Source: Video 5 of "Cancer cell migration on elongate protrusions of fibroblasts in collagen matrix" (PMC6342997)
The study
The authors culture human cancer cell lines together with fibroblasts, on flat dishes and inside collagen gel, and film them to test how the two cell types interact and whether fibroblasts affect how cancer cells move in a three-dimensional matrix.

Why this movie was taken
It is the lung cancer model of the spheroid invasion assay. Mixed spheroids of A549 lung adenocarcinoma cells and primary lung cancer-associated fibroblasts (CAFs, from a patient's lung adenocarcinoma) were embedded in collagen gel. No inhibitor or knockdown is described for this movie. A549 cells carry GFP (green); the fibroblasts are unlabelled and seen only by phase contrast. It is a single view of one representative spheroid, phase contrast merged with GFP. Images were taken every 30 min after 22 h of incubation, so the printed 0h00m is not the time of embedding; the clock runs to 20h00m. Scale bar 50 µm.

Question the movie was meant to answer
What do the A549 cells and the lung CAFs each do over time in and around the spheroid in collagen gel, and how are their positions related?

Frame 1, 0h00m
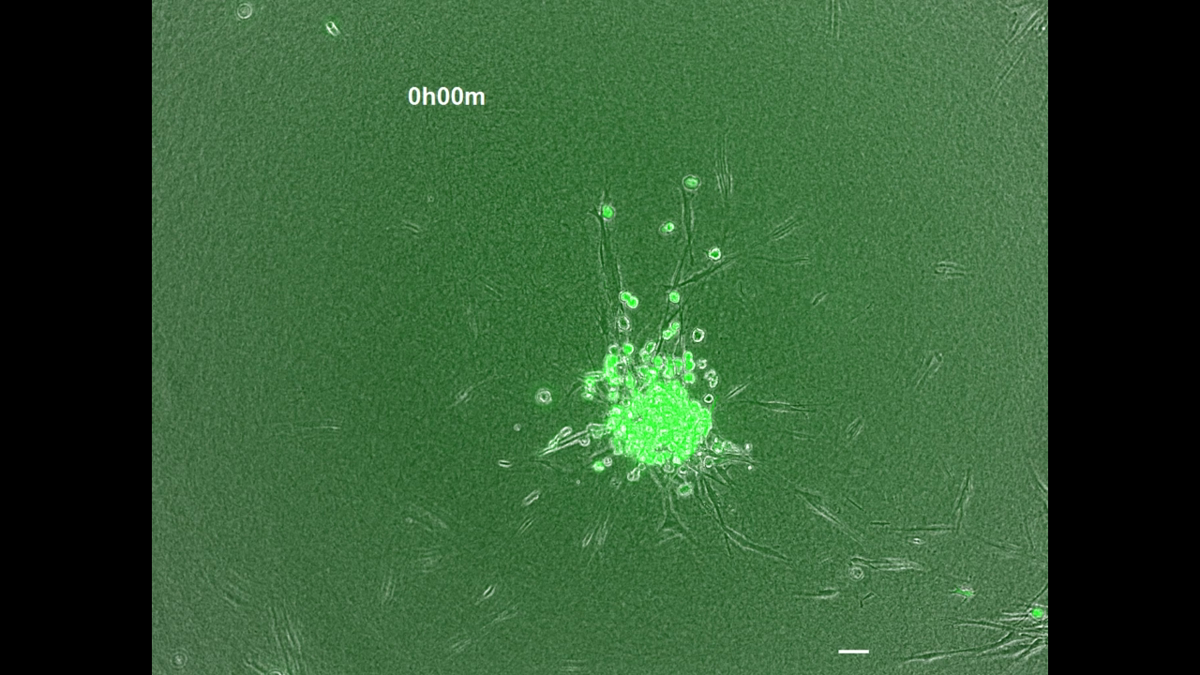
This spheroid mixes two cell types with different ways of handling collagen. A549 cells, marked by GFP, are epithelial tumour cells that tend to cohere. The CAFs, unlabelled, are contractile mesenchymal cells; in other systems they grip fibrils through integrins, pull with actomyosin and cleave matrix with membrane-bound proteases, which can leave tracks that carcinoma cells follow. The movie asks whether A549 cells enter the gel by themselves or in company with CAFs, and which cell goes first.

After 22 h in the gel, the two populations have already begun to separate. Most A549 cells remain in a dense, GFP-bright core, while spindle-shaped CAFs radiate from its rim and lie scattered well beyond it, elongated as cells under traction in collagen are. Some may have been in the gel from the start. A549 cells outside the core are round, single or paired, and most numerous on the flank where long CAF processes reach farthest out; several sit along those processes, one near a tip. That arrangement suggests that CAFs provide a path or a pull, but a still frame cannot show who led, and cells shed during embedding would look similar. Rounded cells without clear GFP at the rim could be retracted CAFs, dim A549 cells or dying cells.

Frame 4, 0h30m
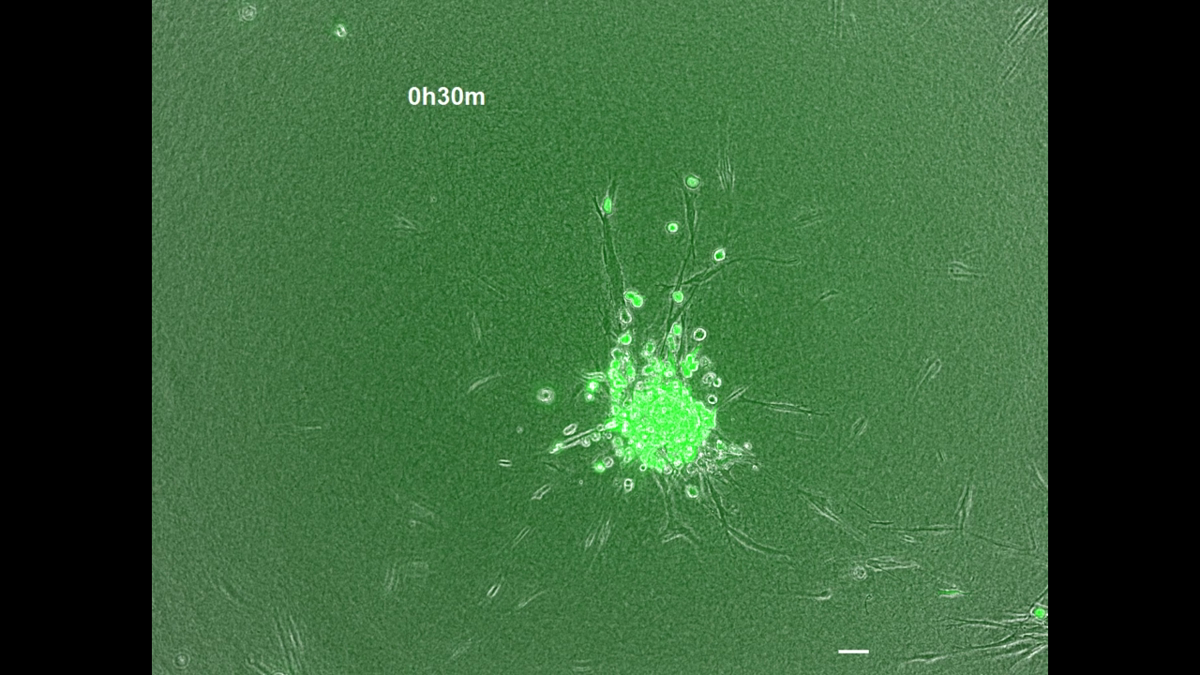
The A549 cells at the rim are changing from passive-looking spheres into cells that probably grip something, and they do so where CAFs are. The A549 cell near the end of the longest CAF process has stretched along it and advanced outward by roughly 10 µm, and one at the base of that process has left the rim by a similar distance. Beside the neighbouring CAF bundle, separate round A549 cells have drawn into a compact group with a pointed, GFP-filled protrusion facing the gel. Another GFP-positive extension now lies along the root of a CAF on a different flank.

Adhesion to the CAF surface, or to collagen it has aligned, would explain this shared axis. The CAF processes were already in place, so here they precede the A549 movement, though one interval cannot separate guidance from towing. Most outlying A549 cells remain round and nearly stationary, including one well off any visible CAF, and the core holds together.

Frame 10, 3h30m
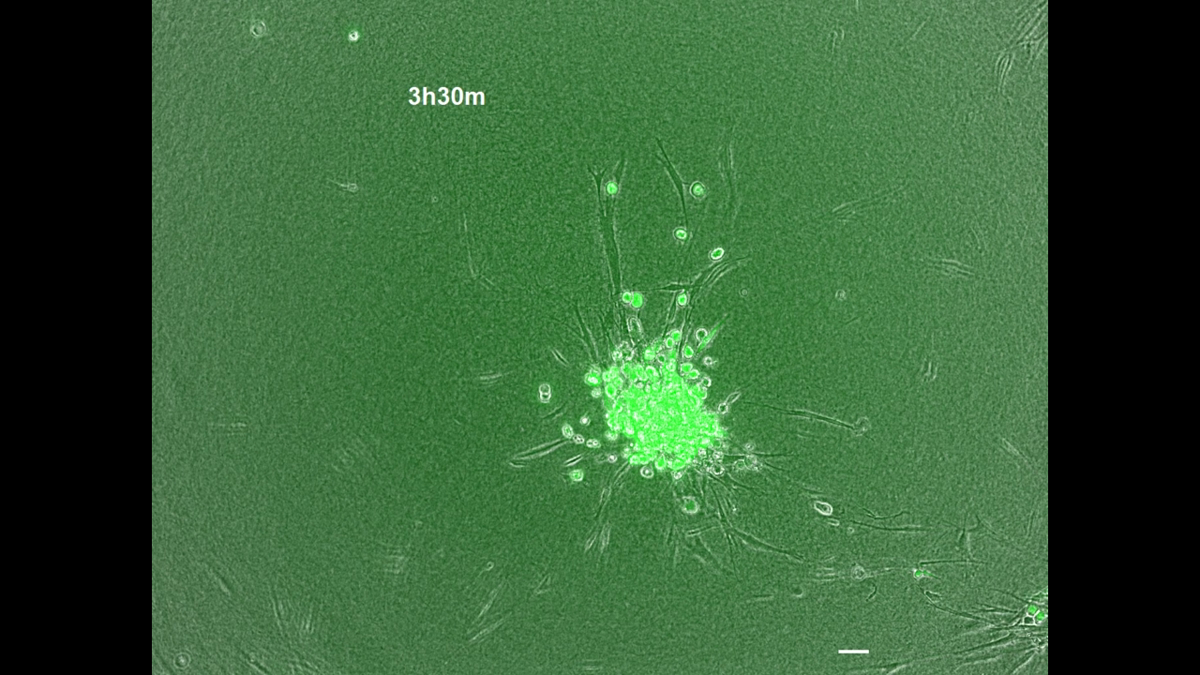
The CAFs are migrating while most A549 cells stay put or regroup, so the two populations are separating in mobility as well as position. On the CAF-rich flank, one CAF moves well past the A549 cell that had marked its tip. That A549 cell stays nearly in place, which argues against firm towing here. The A549 cell on the longest CAF process advances roughly another 25 µm, mostly by 1h30m, then rounds up and stalls, perhaps because its grip was brief. Other CAFs extend from the opposite flanks.

Most A549 groups projecting beside the CAF roots have drawn back into a broader, continuous GFP-bright margin, and a GFP-positive extension on an adjacent flank, roughly 60 µm long at 1h30m, rounds back into the rim by 2h30m. Cell–cell cohesion probably outcompetes matrix grip, although CAF traction could also compact the rim. The exception is the pointed protrusion seen at 0h30m: it lengthens into a thin A549 spindle, about 70 µm long, that holds the CAF-rich direction with its base at the rim.

A round cell beside the spheroid, with only a diffuse GFP glow around it, becomes a doublet by 1h30m, probably by division. Toward the field's edge, a CAF has rounded at 3h30m, through mitosis or retraction, and a small unlabelled body about 20 µm long crawls some 135 µm toward the spheroid. It is far shorter than a whole CAF and could be a shed, motile CAF fragment.

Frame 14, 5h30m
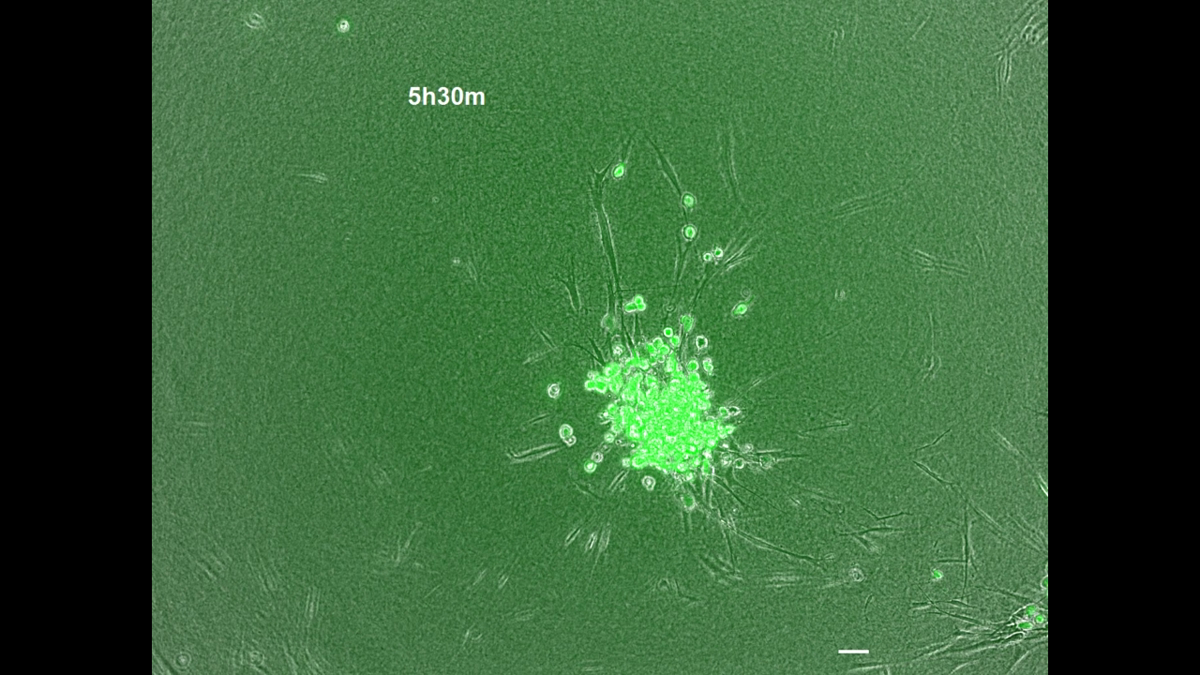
A549 cells are now moving out along directions that CAFs share, but in short bursts. The A549 spindle on the CAF-rich flank clears the rim by 4h00m, is longest at 4h30m, then draws in its rear and by 5h30m has rounded about 75 µm farther out. That order suggests protrusion and grip followed by rear release; no CAF is clearly in contact at the end. The A549 cell near the end of the longest CAF process moves outward again after 4h30m, by about 40 µm, so its stall was a pause.

The CAF tracks do not dictate direction. One outlying A549 cell stretches inward onto a CAF process and rounds there, and another, nearer the core, moves back roughly 35 µm along CAFs. That fits contact guidance better than steady outward towing.

A549 cells also seem to proliferate: one pair beside the CAF bundle, already joined before this interval, separates, and a nearby pair becomes a trio, probably by division. The CAF that was round at 3h30m respreads by 4h00m as a single cell, so retraction is likelier than mitosis. The small unlabelled body beside it keeps crawling toward the spheroid, about 65 µm in 2 h. The core remains cohesive.

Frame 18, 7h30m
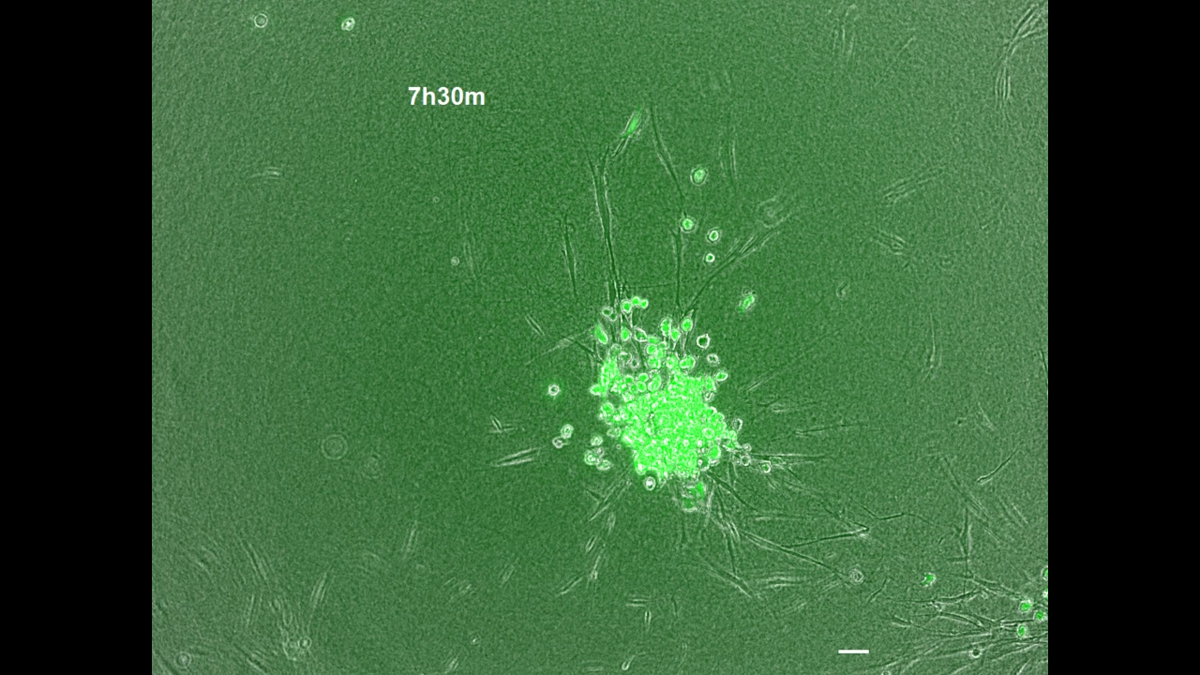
A549 invasion becomes more sustained along one CAF path, while the spheroid begins to loosen at its CAF-rich margin. The A549 cell at the longest CAF process advances at every step, about 80 µm in 2 h, and ends stretched along the process near its outer end. It stays mostly rounded until the last half hour, so it may have crept along with a weak grip, or a moving CAF may have carried it. CAFs still lay this path first, but the A549 cell now sits at its front.

CAF contact is not always needed. Another A549 cell holds its place on a CAF until 6h30m, then leaves it, stretches and rounds up about 45 µm farther out, perhaps using collagen the CAF had already aligned.

Around the CAF roots, gaps open between A549 cells and one elongates beside the long CAF. Local cohesion is probably giving way to matrix or CAF adhesion, or traction is prying cells apart. The trio there unfolds into a row, then loosens without advancing, and the rest of the core stays compact.

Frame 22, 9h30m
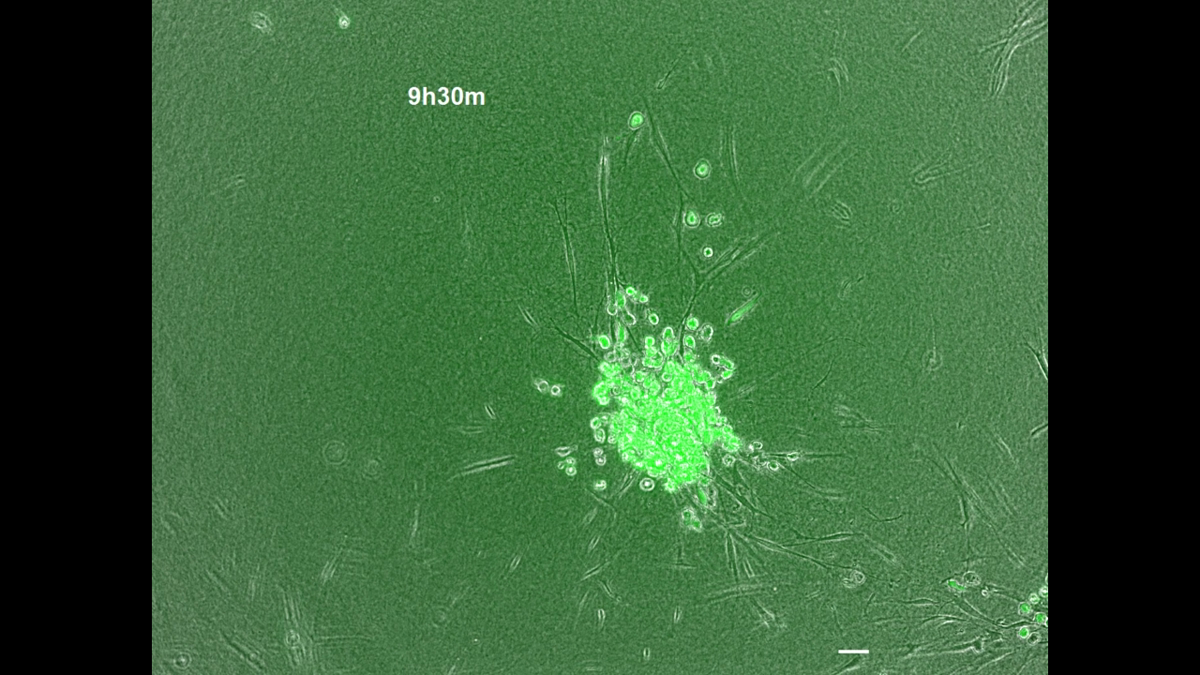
A549 cells are alternating between grip and release rather than invading steadily, so the advance along the longest CAF path has not continued. The A549 cell at its front gains only about 10 µm through 8h30m, while a thin GFP-filled tail still runs back to the CAF's tip. At 8h30m the CAF tip thickens with a gap between it and the tail, and by 9h00m the tail has thinned to GFP-positive remnants and the cell has rounded in place. Loss of this CAF anchorage would explain the stall. A thin unlabelled strand stays beside the A549 cell with no visible link to the CAF, perhaps a shed piece of CAF process.

The A549 cell that had left the rim as a spindle shuttles instead: it moves about 35 µm back toward the spheroid by 8h30m, then draws out into a GFP-filled spindle, roughly 70 µm long, and edges outward again. Its radial axis, without a clearly touching CAF, suggests that it grips collagen aligned by CAF traction, though a thin CAF beneath cannot be excluded.

At the CAF roots, loosened A549 cells remain separated, with some elongating and only slight outward progress. On the opposite flank, a small GFP-positive group shifts out about 30 µm among CAFs and remains close to the core, as cohesive cells would.

Two outlying cells become doublets, probably by division, so local growth also adds cells outside the core.

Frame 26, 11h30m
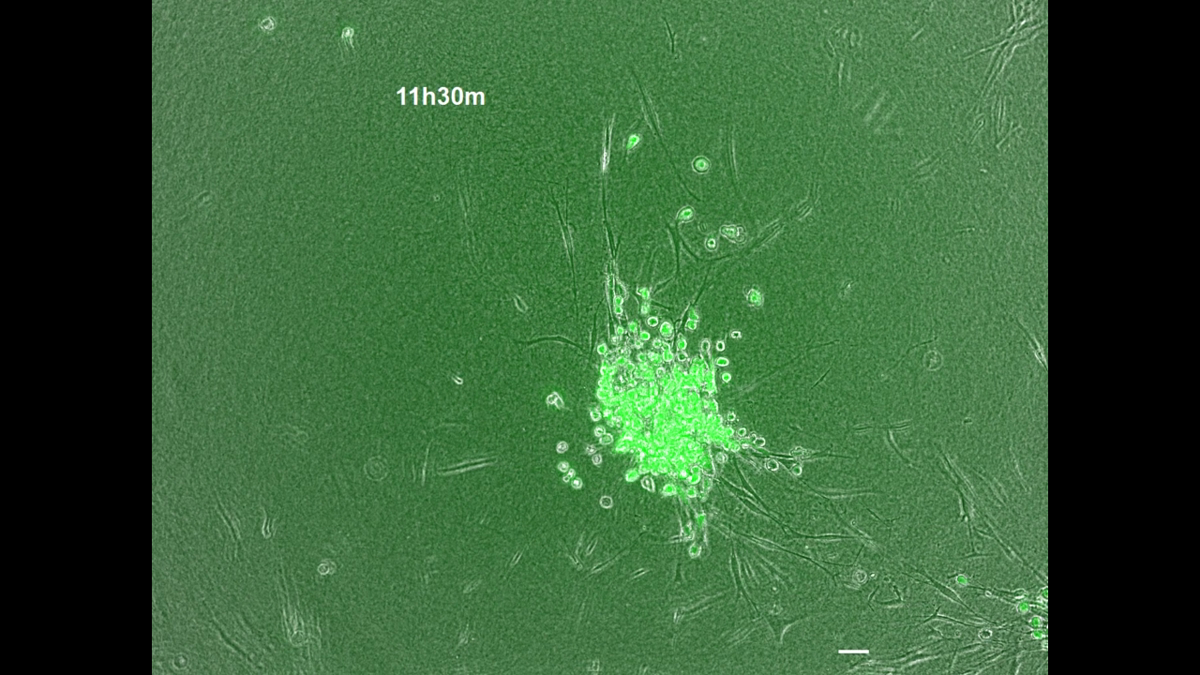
The most sustained A549 outgrowth is now a file among CAFs on the far flank, while the most distant cell divides and its daughters turn back. The small group on the far flank keeps advancing, with its leading cell gaining about 40 µm over 2 h in steady steps. Loosely spaced A549 cells trail it back to the core, so cohesion no longer keeps the group compact. CAF-aligned collagen or CAF surfaces probably guide it.

At the front of the longest CAF path, the A549 cell that had rounded becomes two separate GFP-positive bodies by 10h00m, so its rounding ended in probable division and need not mean only lost grip. The pair then moves about 25 µm inward by 11h30m beside the thin unlabelled strand, the two bodies overlapping. The path therefore supports travel both ways. The spindle-shaped A549 cell shortens and rounds near its leading end, as expected if its rear released.

The branched CAF loses its visible link to the spheroid by 10h30m, yet nearby A549 cells do not retract with it. Around the CAF roots and adjacent flank, more rounded A549 cells separate from the rim, consistent with continuing loss of cohesion, though division may contribute. A brief protrusion elsewhere on the rim retracts by 10h30m.

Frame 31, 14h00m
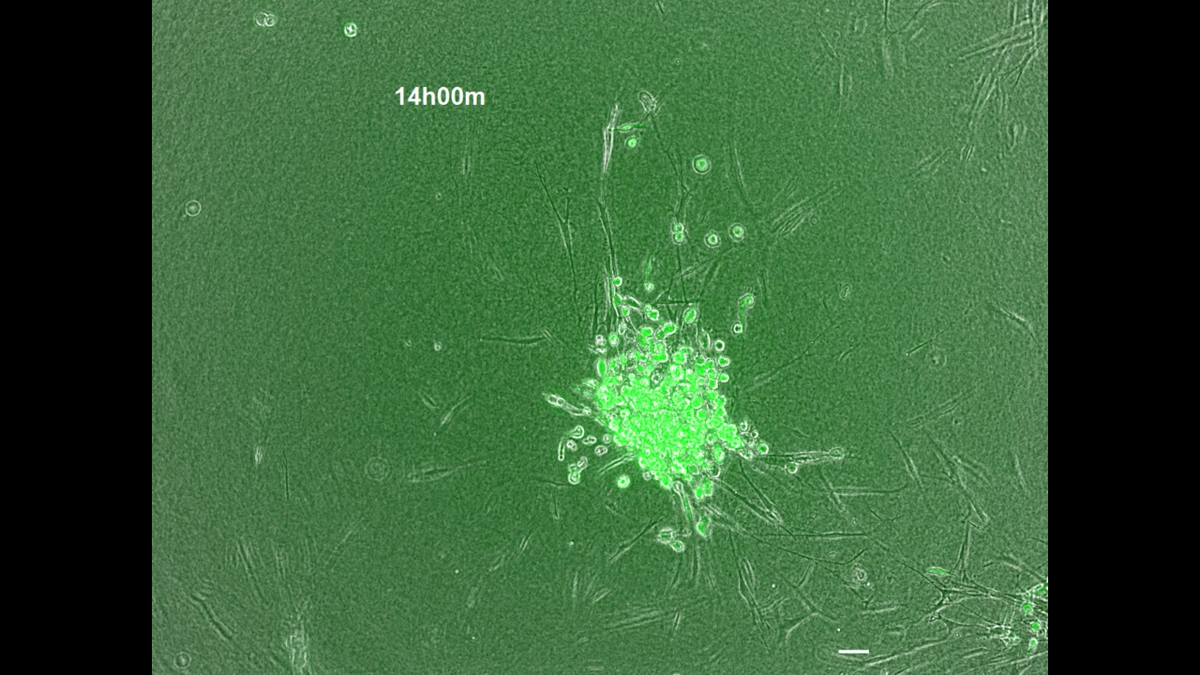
The A549 cells continue to divide, pause and stretch, so outgrowth now comes partly from local proliferation. The A549 pair between the outer ends of two long CAFs separates: one cell stays round, and by 14h00m the other lies as a spindle across the gap towards the long CAF, so presumed daughters can regrip within hours of dividing. Another outlying A549 cell slides about 30 µm inward along a CAF, rounds, and is a doublet by 14h00m, probably by division.

At the CAF roots, one A549 cell sends out a thin GFP-filled process, roughly 55 µm long by 13h30m, while its body gains only about 15 µm. The A549 cell that had left the rim as a spindle instead sends GFP-filled processes towards the core, again arguing for bidirectional guidance rather than a steady pull.

On the far flank, the file's front stalls and shifts sideways; an A549 cell behind it draws nearly level by 12h30m, then slips back. On an adjacent flank, a CAF body moves outward along its long process, leaving round A549 cells behind. CAF migration therefore does not necessarily tow its neighbours.

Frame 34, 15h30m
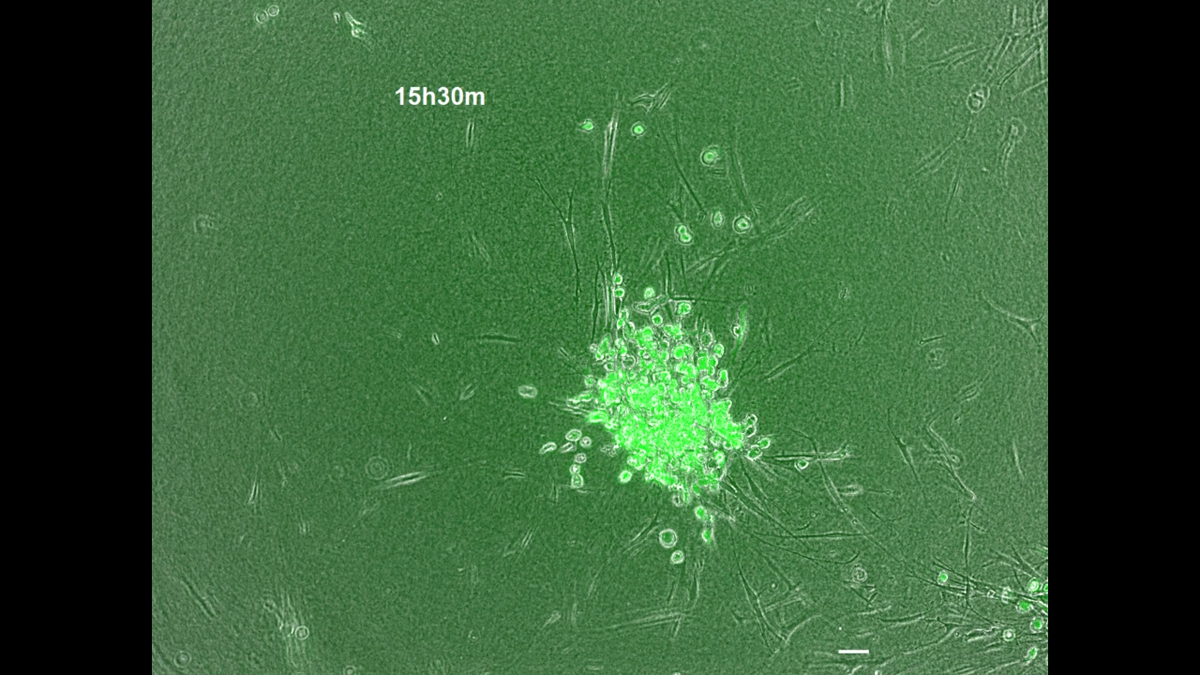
The outer A549 cell now shows that a CAF is not a one-way rail. The presumed daughter stretched between the two long CAFs reaches the nearer one by 14h30m, crosses its axis and rounds up on the other side by 15h30m, about 65 µm from its start. It probably used CAF surface or cross-running collagen, or passed in another plane; its sister drifts outward while still round.

Exit from the spheroid is reversible too. The A549 cell that had left the rim as a spindle extends its inward process to the core margin by 15h00m, and its body then slides along it, leaving a GFP-filled spindle nearly 100 µm long at 15h30m. The A549 cell that extended a thin process at the CAF roots retracts it by 14h30m and rounds with no further gain. In the far-flank file, the front cell edges outward about 20 µm as A549 cells behind shorten and separate, and a neighbour swells into a large, dim sphere, perhaps entering mitosis.

Some cells move alone: one of the pair lying beside the spheroid moves about 45 µm farther out and rounds without a bright A549 follower, its type uncertain because only a diffuse GFP glow surrounds it. Far from the spheroid, a rounded cell becomes a doublet, then spreads thin processes, consistent with CAF division and respreading.

